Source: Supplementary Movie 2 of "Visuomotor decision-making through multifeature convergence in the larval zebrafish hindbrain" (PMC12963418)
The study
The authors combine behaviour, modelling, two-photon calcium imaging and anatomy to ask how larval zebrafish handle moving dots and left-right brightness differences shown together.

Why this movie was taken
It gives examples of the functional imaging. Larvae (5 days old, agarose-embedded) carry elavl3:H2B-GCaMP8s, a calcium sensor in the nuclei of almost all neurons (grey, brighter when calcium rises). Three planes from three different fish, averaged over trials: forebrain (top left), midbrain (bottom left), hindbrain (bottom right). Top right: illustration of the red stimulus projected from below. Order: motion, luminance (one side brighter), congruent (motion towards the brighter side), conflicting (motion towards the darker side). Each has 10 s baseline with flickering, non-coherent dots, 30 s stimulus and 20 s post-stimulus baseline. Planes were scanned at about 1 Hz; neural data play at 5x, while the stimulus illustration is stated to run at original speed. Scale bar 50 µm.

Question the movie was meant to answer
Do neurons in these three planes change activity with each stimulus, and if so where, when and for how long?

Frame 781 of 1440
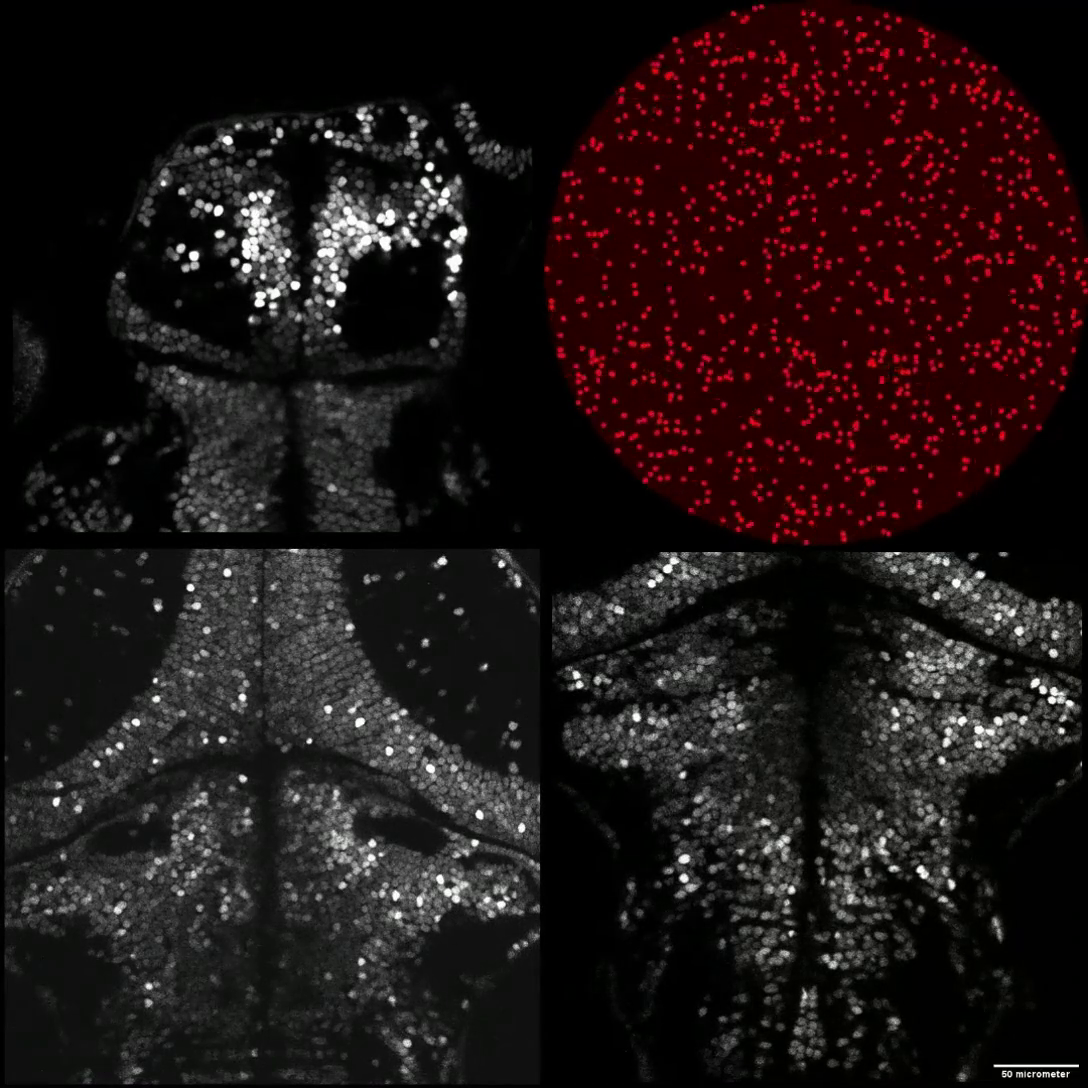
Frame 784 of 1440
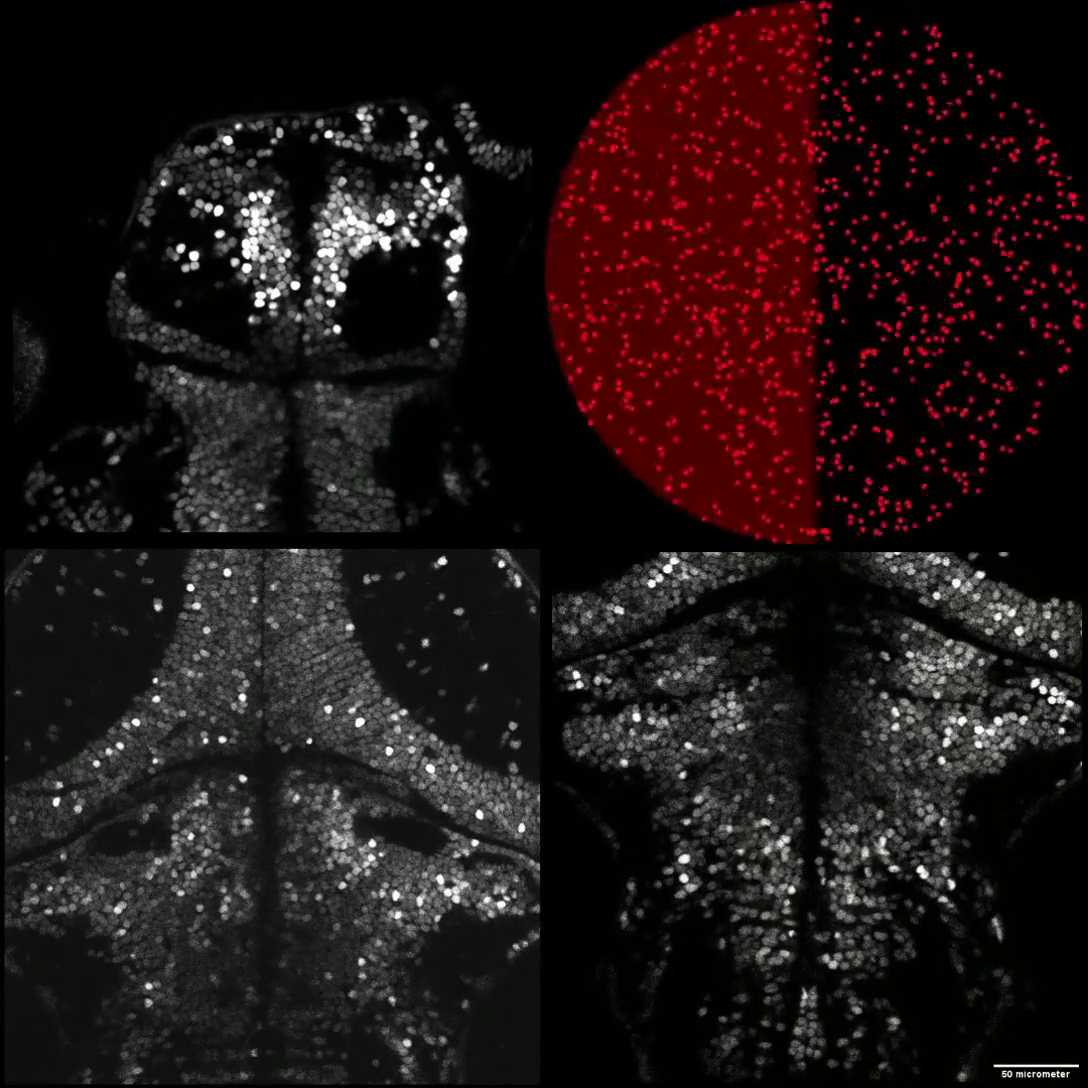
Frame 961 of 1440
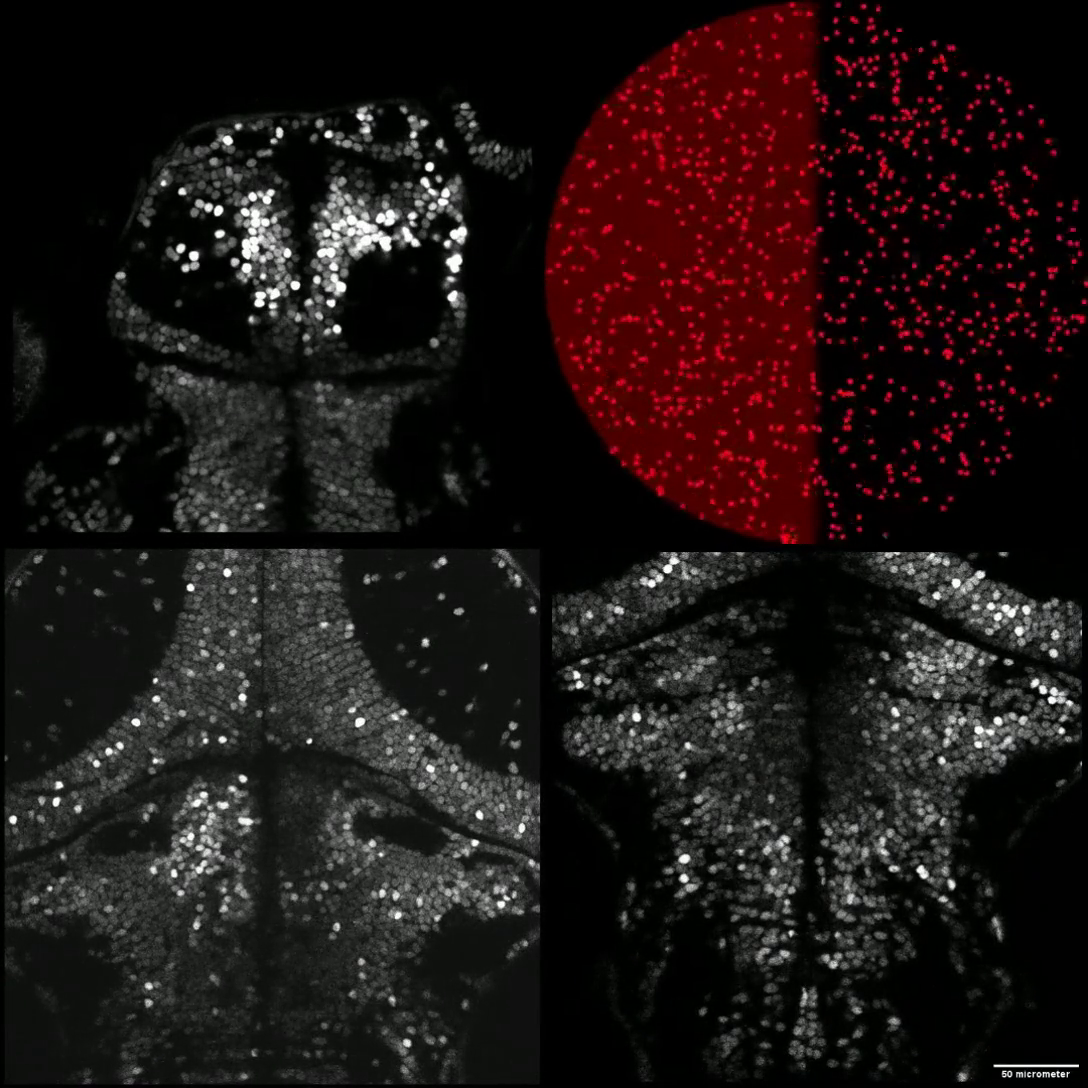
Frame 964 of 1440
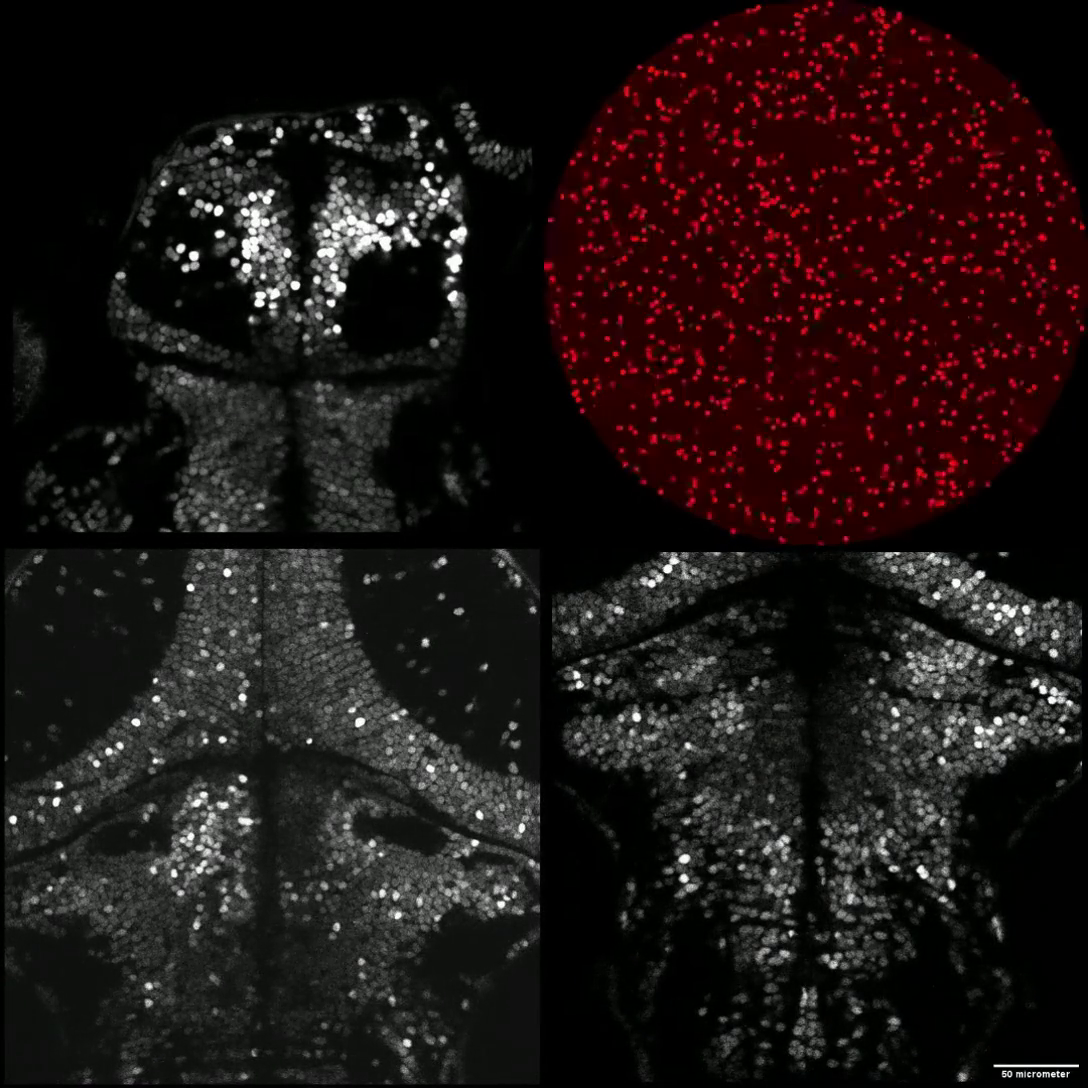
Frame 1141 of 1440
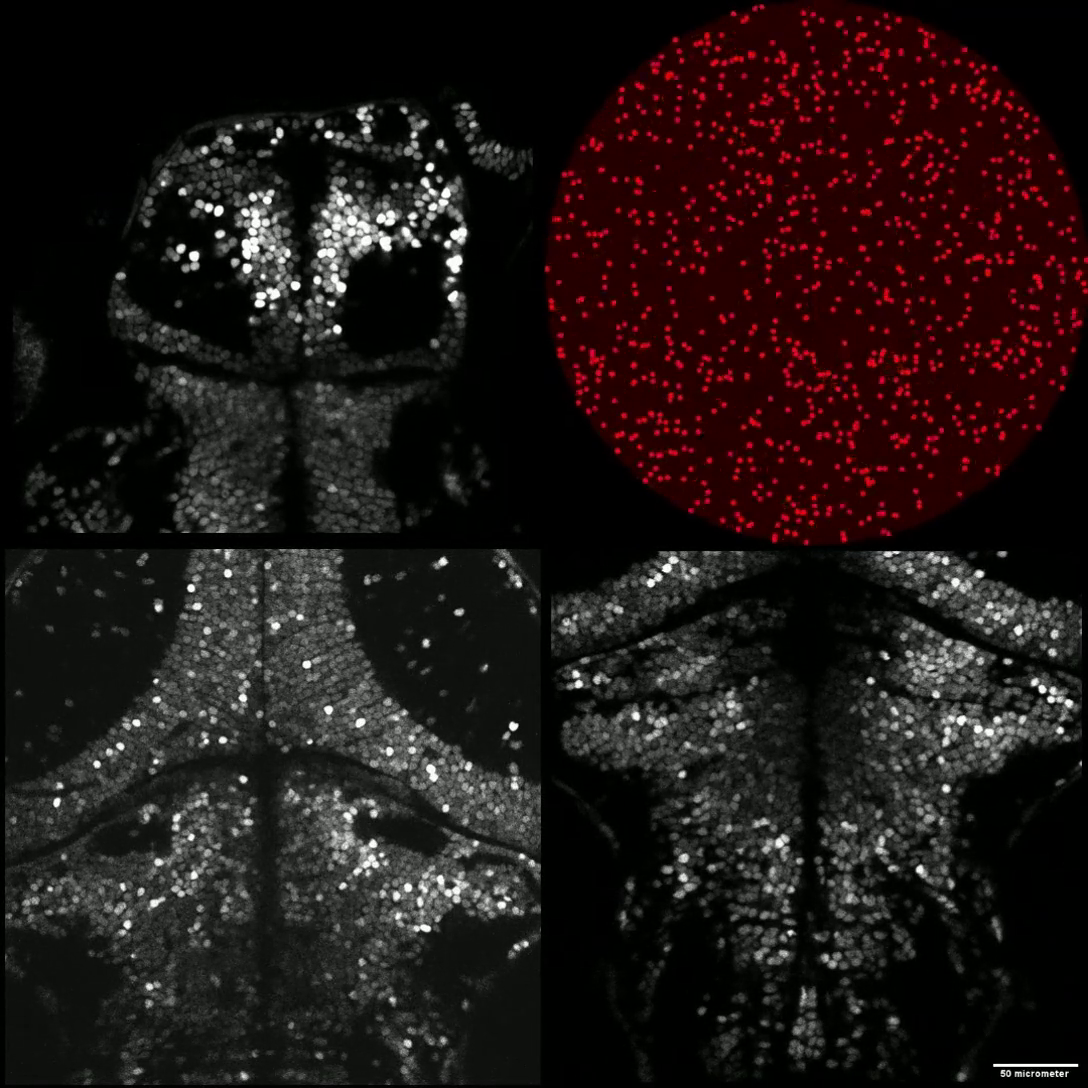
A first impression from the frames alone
Light on the opponent side appears to delay suppression of neuropil-bordering cells: a candidate convergence site. Seen: these nuclei dim from the start of the congruent cue but hold up for about 10 s in conflict before falling far below baseline. More medial nuclei on that side dim within about 5 s in conflict. In luminance alone, neuropil-bordering nuclei brighten briefly on both sides. Inference: a brief luminance-change excitation and a slower motion-linked suppression may sum in these cells, so the cue conflict is expressed here for a few seconds although the medial group shows little of it. The cells that show the cleanest motion build-up may therefore not be the ones where the cues meet.

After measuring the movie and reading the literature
Light may briefly delay motion-driven silencing in hindbrain cells
In one zebrafish, seven of nine hindbrain cells that go quiet during leftward motion did so later when their own side brightened than when it darkened, but activity swelled across much of the brain plane at the same moment, and the authors already plot cells that combine motion and light.

The decisive tests cannot be run here. Single trials, right-bright light without motion, and comparable planes from other fish are not in the movie.

The anterior hindbrain of this fish behaves as two opposed halves: leftward dots raise activity on the left and lower it in many nuclei on the right. I followed 25 of 56 right-hand nuclei that dim across the motion blocks, after correcting a fixed image shift per block.

The first reader's contrast is partly there. Nine lateral nuclei reach half of their suppression 3 s after motion alone, 5 s after congruent and 11.5 s after conflicting cues; nine medial ones take 3.5, 5.5 and 6 s. In 7 of the 9 lateral cells conflict is later than congruent, with one tie and one reversal. Seven of nine respond briefly to luminance alone; medial cells on average do not. But congruent light slows suppression too, in both groups. The early conflict excess is shared by seven intermediate cells, is not significantly larger in lateral than medial cells (p=0.19), and is small or absent in the cells nearest the neuropil. A special border class is therefore not supported.

Whether light causes the conflict-specific delay cannot be told. Adding motion and luminance responses predicts the courses roughly, but conflict is held up by a further 0.15 or so around 15-25 s (inferred), and cell-by-cell prediction fails. Activity outside this area swells then too, from about 3 s before the cue, and left lateral, right lateral and left tectal cells show a larger conflict excess than the lateral cells. Subtracting the swell one-to-one abolishes the delay; at the fitted gain of 0.47 it stays 10.5 s. Six of nine lateral cells rise slightly before the cue, though their mean does not. Drift within the luminance block is as large as the effect. The few suppressed cells of the hindbrain-plane fish show no such delay.

The biology is already in the source paper. Fig. 3f plots multifeature cells that, under non-preferred motion plus light, show a small bump and then fall below baseline, while motion cells simply fall. The authors conclude that motion and luminance add in these cells and attribute the suppression to inhibition from the other side. Wolf and colleagues had found transient ON and OFF drive to opposed hindbrain groups. Supplementary Figs 3 and 5 were read as legends only.

What is left is a weak lead about position, from nine cells in one fish. The recorded right-bright trials and atlas-registered cells of the other fish would test it.

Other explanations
1. Plane-wide spontaneous or arousal activity in the conflict average (0.6 for the conflict-specific excess). For: begins about 3 s before the cue; equal or larger X-C in left lateral, right lateral, left tectal and left active cells; one-to-one subtraction removes the delay. If Fig. 3c is this plane, about 4-8 trials enter each average. Against: at the fitted gain of 0.47 the delay stays 10.5 s; medial cells and right tectum lack the X-C excess.
2. Stronger response to brightening than to darkening on the cell's own side (0.15). For: conflict puts light on that side. Against: left mirror cells respond about +0.1 to brightening on their side, right lateral cells about +0.2 to darkening on theirs. The direct test, right-bright without motion, is not in the movie.
3. Slower build-up of the left active group in conflict, so later withdrawal (0.1). Against: that group responds more in conflict than in congruent, and medial cells show little extra delay in conflict.
4. Drift, focus or saturation (under 0.05). Shifts constant within a block and corrected; 6 of 56 nuclei approach saturation.

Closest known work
Nearest: PMC12963418 (source, opened). Same: cells suppressed by non-preferred motion with a brief luminance bump, read as additive convergence; Fig. 3 pools 15 fish. Left as new: only a possible position effect and a conflict-specific delay, neither established here.
PMC5608914 (Wolf 2017, opened by passages): an oscillating hindbrain population with reciprocal inhibition gets transient ON input from the same-side eye and OFF input from the opposite eye. Same: brief luminance drive onto laterally opposed hindbrain groups. Differs: no moving dots or motion-light conflict in the passages read.
PMC13253138 (abstract opening only, a check, not opened): phototaxis model with a luminance-change pathway.

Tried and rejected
- Selecting on the motion block alone made lateral congruent look nearly as slow as conflict (9.5 vs 11.5 s); replaced by selection on the mean of three blocks.
- Defining the border by distance under 25 px: 4 selected cells, X-C +0.09; 15 unselected, X below C. Counts against the border claim.
- Cell-by-cell additive test: correlations near zero or weak.
- Single trials could not be read for bordering cells from Fig. 3c.
- A first segmentation script returned nothing and was replaced.

